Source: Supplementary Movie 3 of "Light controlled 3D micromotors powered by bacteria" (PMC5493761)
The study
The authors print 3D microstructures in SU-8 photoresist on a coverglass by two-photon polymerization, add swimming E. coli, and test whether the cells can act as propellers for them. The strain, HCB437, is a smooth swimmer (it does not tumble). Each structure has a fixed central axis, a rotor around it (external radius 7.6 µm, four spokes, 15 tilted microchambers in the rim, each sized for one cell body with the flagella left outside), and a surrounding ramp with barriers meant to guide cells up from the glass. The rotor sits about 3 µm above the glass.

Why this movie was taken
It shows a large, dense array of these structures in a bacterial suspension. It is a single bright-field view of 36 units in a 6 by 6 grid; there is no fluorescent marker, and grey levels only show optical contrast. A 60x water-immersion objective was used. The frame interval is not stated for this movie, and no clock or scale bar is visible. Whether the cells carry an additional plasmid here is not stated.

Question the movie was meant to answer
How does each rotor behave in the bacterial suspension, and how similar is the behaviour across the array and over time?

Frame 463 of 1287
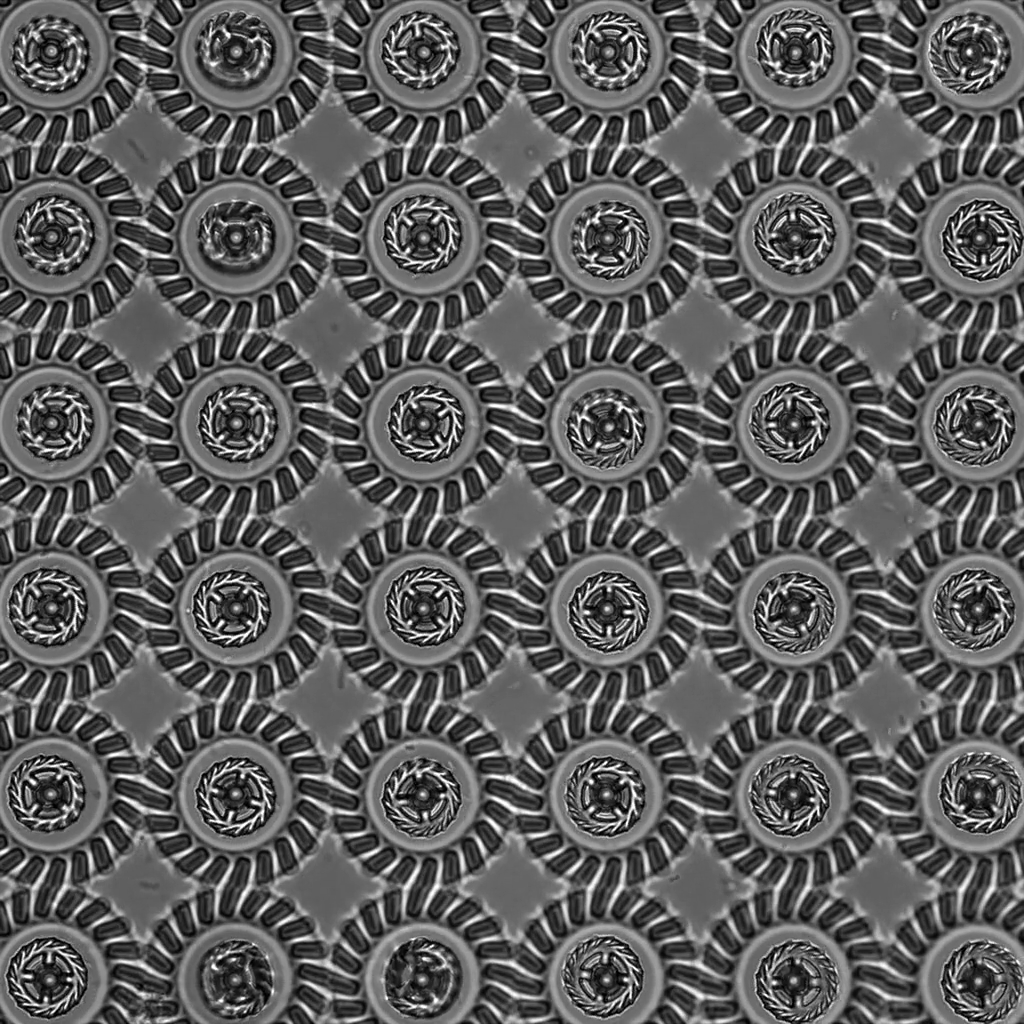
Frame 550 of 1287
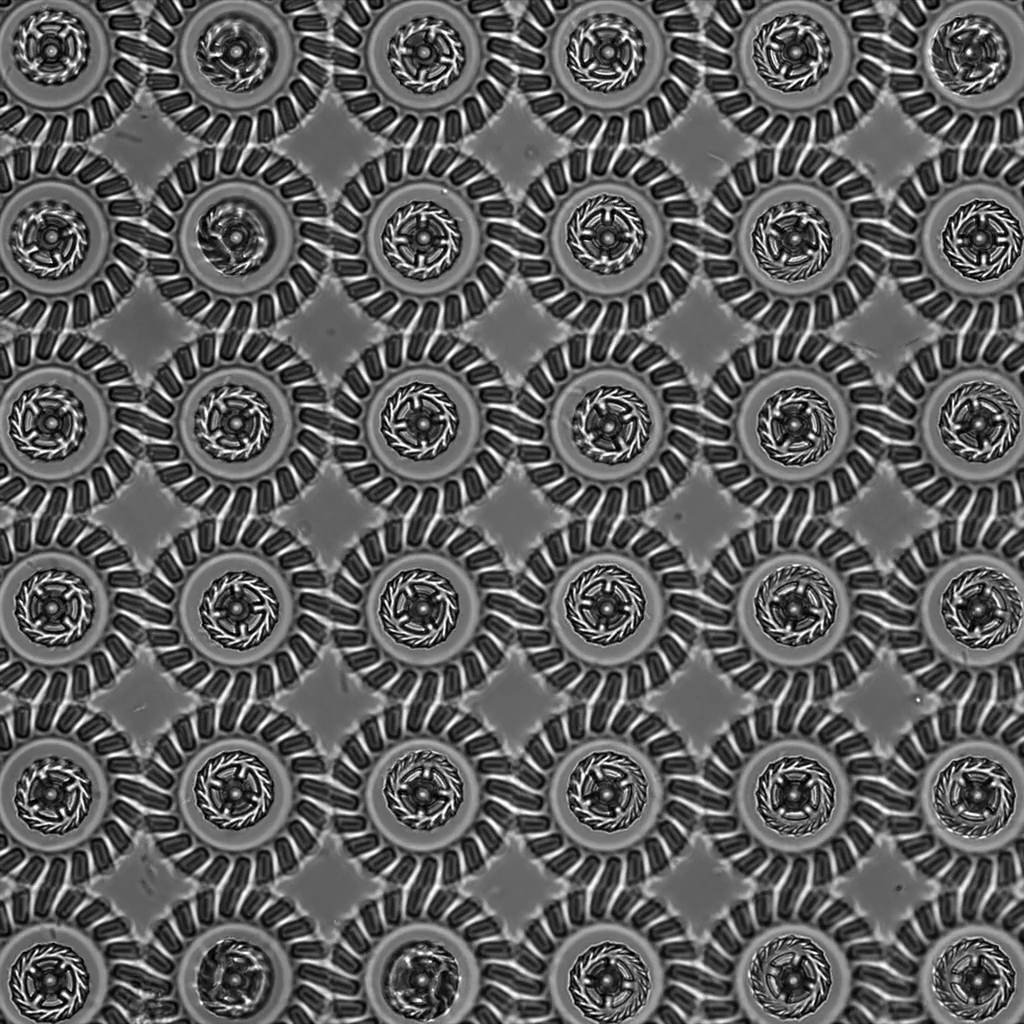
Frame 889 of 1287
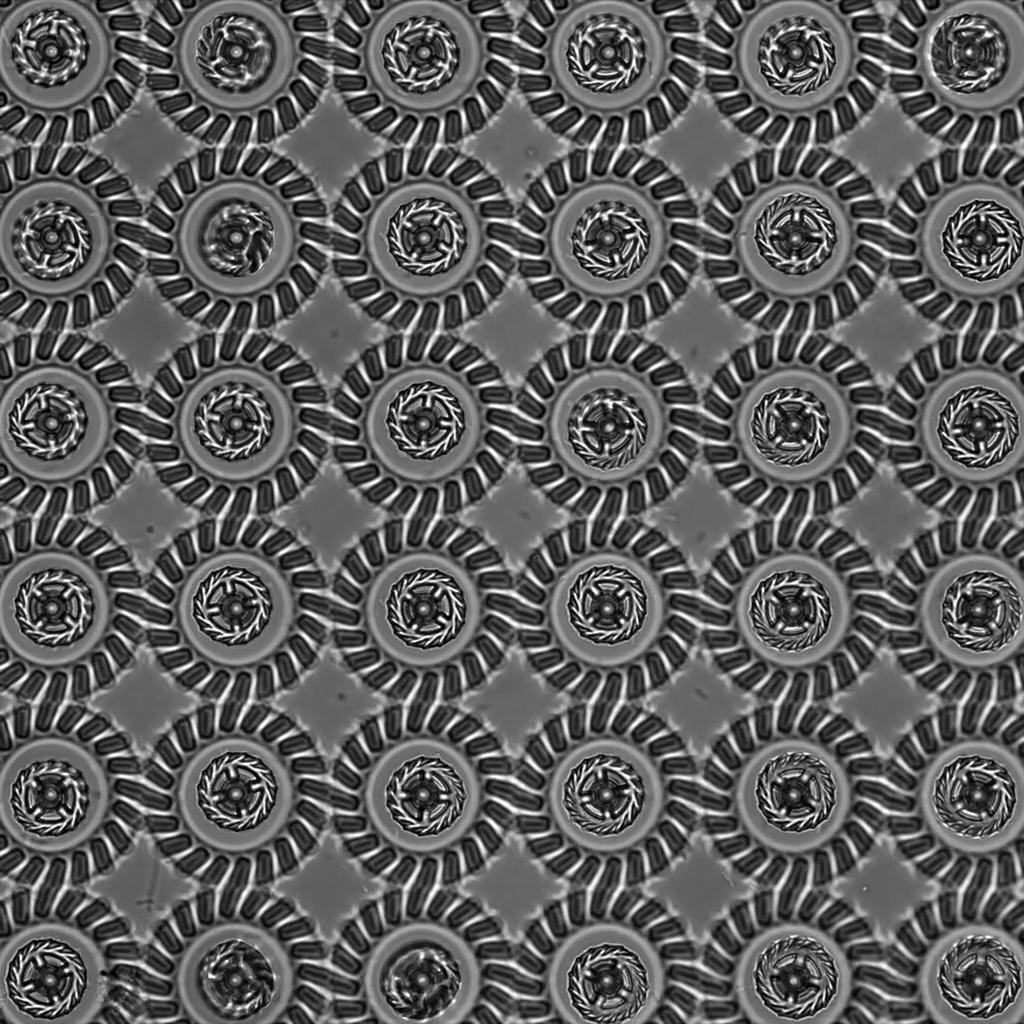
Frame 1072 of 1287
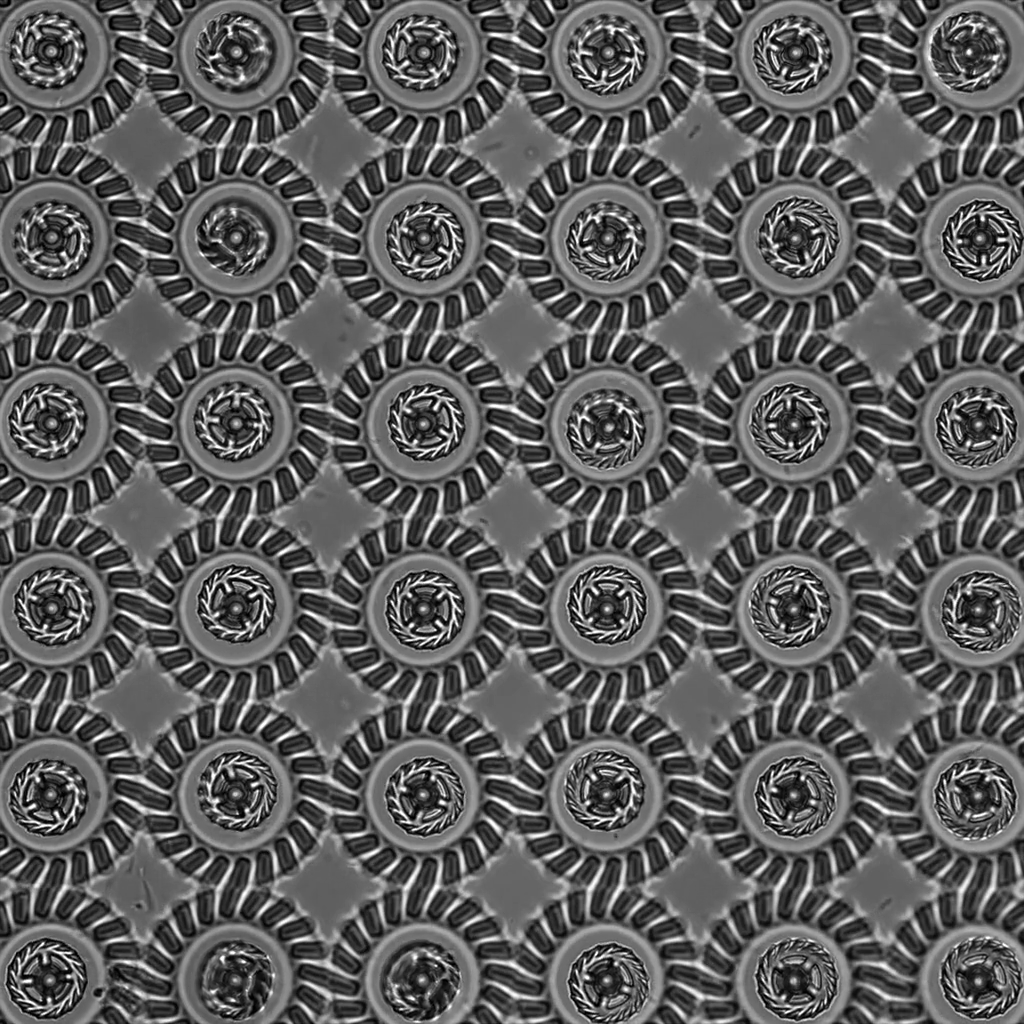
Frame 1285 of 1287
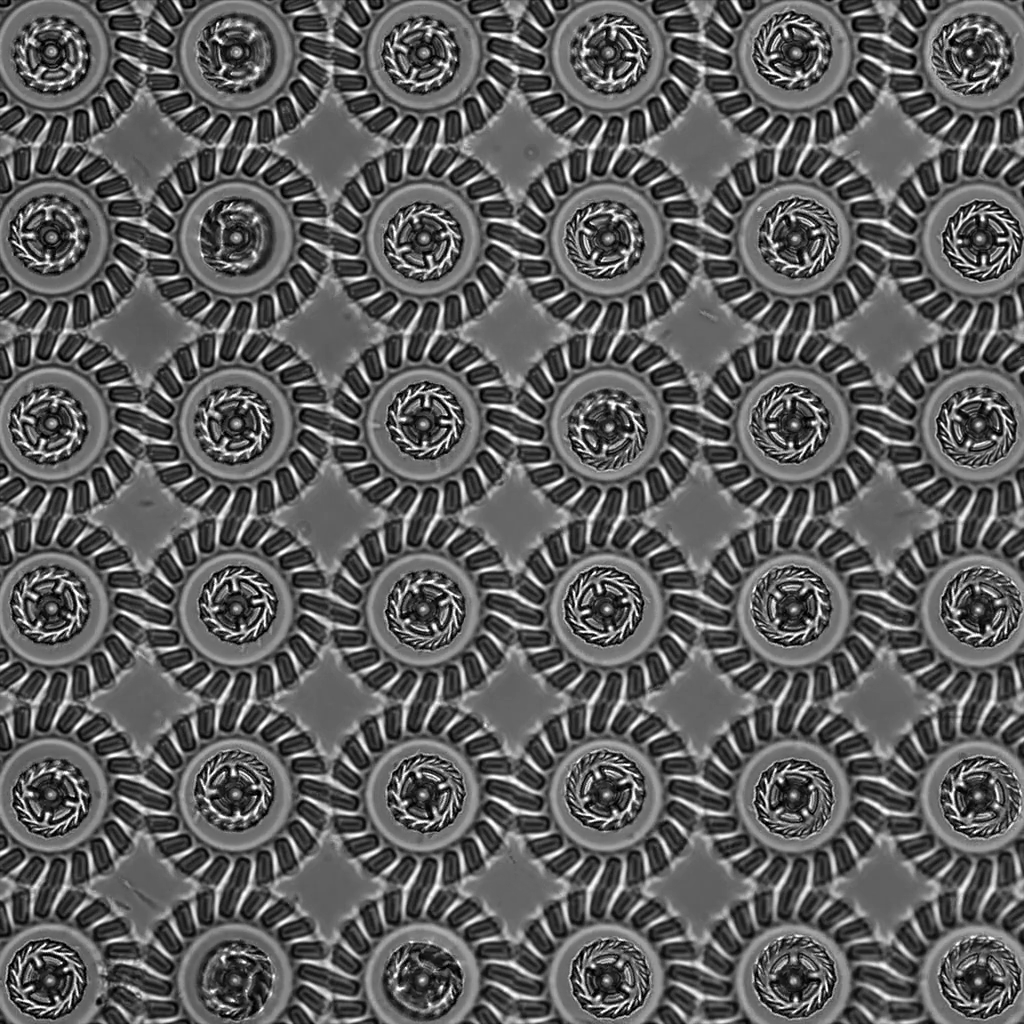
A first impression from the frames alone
The fastest rotor stops within a few frames and never restarts, while spots on its rim keep flickering. Seen: this rotor turns at about 2.2 degrees per frame, the fastest in the array, then stops near frame 343 without first slowing. It holds the same spoke angle for the remaining 940 or so frames, and small bodies keep flickering at fixed spots on the rim. Known: at this scale inertia is negligible, so speed follows net torque at once. Inference: many independent cells would be unlikely to fail together, so a sudden mechanical lock, such as a wedged rim, a seized hub or a cell caught under the rotor, fits better than loss of drive. If so, sustained thrust from many cells cannot free the lock, which makes jamming a separate failure mode from cell exhaustion.

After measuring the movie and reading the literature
Two of 36 bacteria-driven rotors suddenly lock
In a movie captioned as 36 microrotors all spinning smoothly, 2 of the 36 stop within a few frames and stay still to the end, held more rigidly than a free wheel with dead bacteria should be, which points to a mechanical lock whose cause cannot be seen.

What cannot be settled comes first: the cause of the stop is not visible, the push of the cells after it was not measured, no locked rotor was freed, and only every third frame could be read.

Each rotor is a wheel on a post, pushed by up to 15 E. coli held in its rim. Nothing coasts at this scale, so a stop reports the torque balance at that moment.

The reader's stop is real. Rotor 2,6, the fastest of 36 (2.23 deg/frame, next 2.15), goes from full speed to rest between frames 340 and 346. The reader missed rotor 3,6, directly below, which stops near frame 1060 over about 6-9 frames. So 2 of 36 stop; 0 of 17 do in the other two movies, a difference that chance explains.

The reader argued that many cells would not fail together. A better test is Brownian motion. From the paper's drag, a wheel with dead cells should wander about 7 deg rms over the rest of the movie for 2,6 and 3 deg for 3,6, at an assumed 50 frames/s. The measured spread is 0.05 and 0.01 deg, by a method that recovers synthetic turns of 0.5 and 2 deg. Compression could hide sub-pixel jitter but not several degrees. Both wheels are held.

Are the cells still active? In 2,6, two sites at the rim edge fluctuate in the same places on the wheel before and after (157 and 187, then 157 and 186 deg; r = 0.67, shifted maximum 0.26). This is best read as trapped cells still moving, but it covers two sites of 15 chambers, and inside the rim the flicker is no stronger than on fixed structure. In 3,6 the match fails (r = 0.21).

What holds the wheel is inferred. Its final pose was passed freely twice, so a fixed catch is unlikely. A blur before the stop was an array-wide focus change, which might have contributed. Hub sticking is the likeliest cause, since the paper says uneven loading presses hub to post; a hidden cell or debris remains possible.

The paper reports neither stop; its caption says all 36 spin smoothly. It does mention rotors stuck to the axis before loading. Nothing closer was found. This is a modest new case of a known kind. The claim that sustained thrust cannot free the lock is untested; nudging a locked rotor with tweezers would test it.

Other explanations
1. Loss of drive alone: about 3% for 2,6, about 7% for 3,6. Against: no earlier decline in 2,6; no Brownian rotation in either; 34 other rotors keep turning. Cell activity speaks against it only for 2,6 (2 matched sites of 15 chambers). Loss of drive followed by sticking of a stopped rotor would need both within about 3-6 frames in 2,6; less excluded in 3,6.
2. Torque balance by oppositely acting cells: about 1%; a free balanced rotor would still jitter.
3. Movie artefact: about 3%; edge sites at 2,6 still fluctuate and 34 rotors move in the same frames. Compression could hide sub-pixel jitter only.
4. Lift or tilt before locking: not supported for 2,6 (the blur is array-wide); open for 3,6 (own sharpness change near frames 935-945).
5. Focus movement as trigger for 2,6: cannot be excluded, about 5%; 35 other rotors went on and 3,6 stopped without one.
6. Shared local cause: the two are neighbours in the last column; 60 of 630 pairs in a 6 by 6 grid are direct neighbours (about 10% by chance, my arithmetic), so no evidence either way.

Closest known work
Nearest, opened: PMC5493761 (source). Same: same rotors, sticking to the axis known before loading, contact force from uneven loading. Left as new: 2 of 36 loaded, running rotors lock during the movie, and absence of Brownian rotation separates this from exhaustion. PMC4532854 (opened, keyword passages only): microgears driven by light at an interface, no axis; hits were references only, nothing on locking. PMC6068192 (abstract only): rotating Mycoplasma ghosts stopped by a blocked binding target, a chemical stop. A gliding-bacteria rotor with intermittent motion (Hiratsuka 2006) is known to me here only through the source's summary. Nine searches of open PubMed Central found no report of locking in bacteria-driven rotors; papers outside it were not covered. Sticking of micro-parts is well known in microfabrication (established knowledge).

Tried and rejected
Lift of 2,6 before its stop: rejected, blur at 271-316 is array-wide. Fixed geometric catch: rejected for 2,6, same pose passed freely twice. Small angle steps after the stop in the first tracker: centre-detection errors, absent on fixed-centre registration. First tracker under-counted speed because rotors orbit off centre; ranking redone by recurrence. Came out against: rim-interior flicker is not above fixed structure; flicker match fails for 3,6. Could not be run: full frame rate of the main movie, fluorescence of this array, freeing a locked rotor, a direct undriven control.

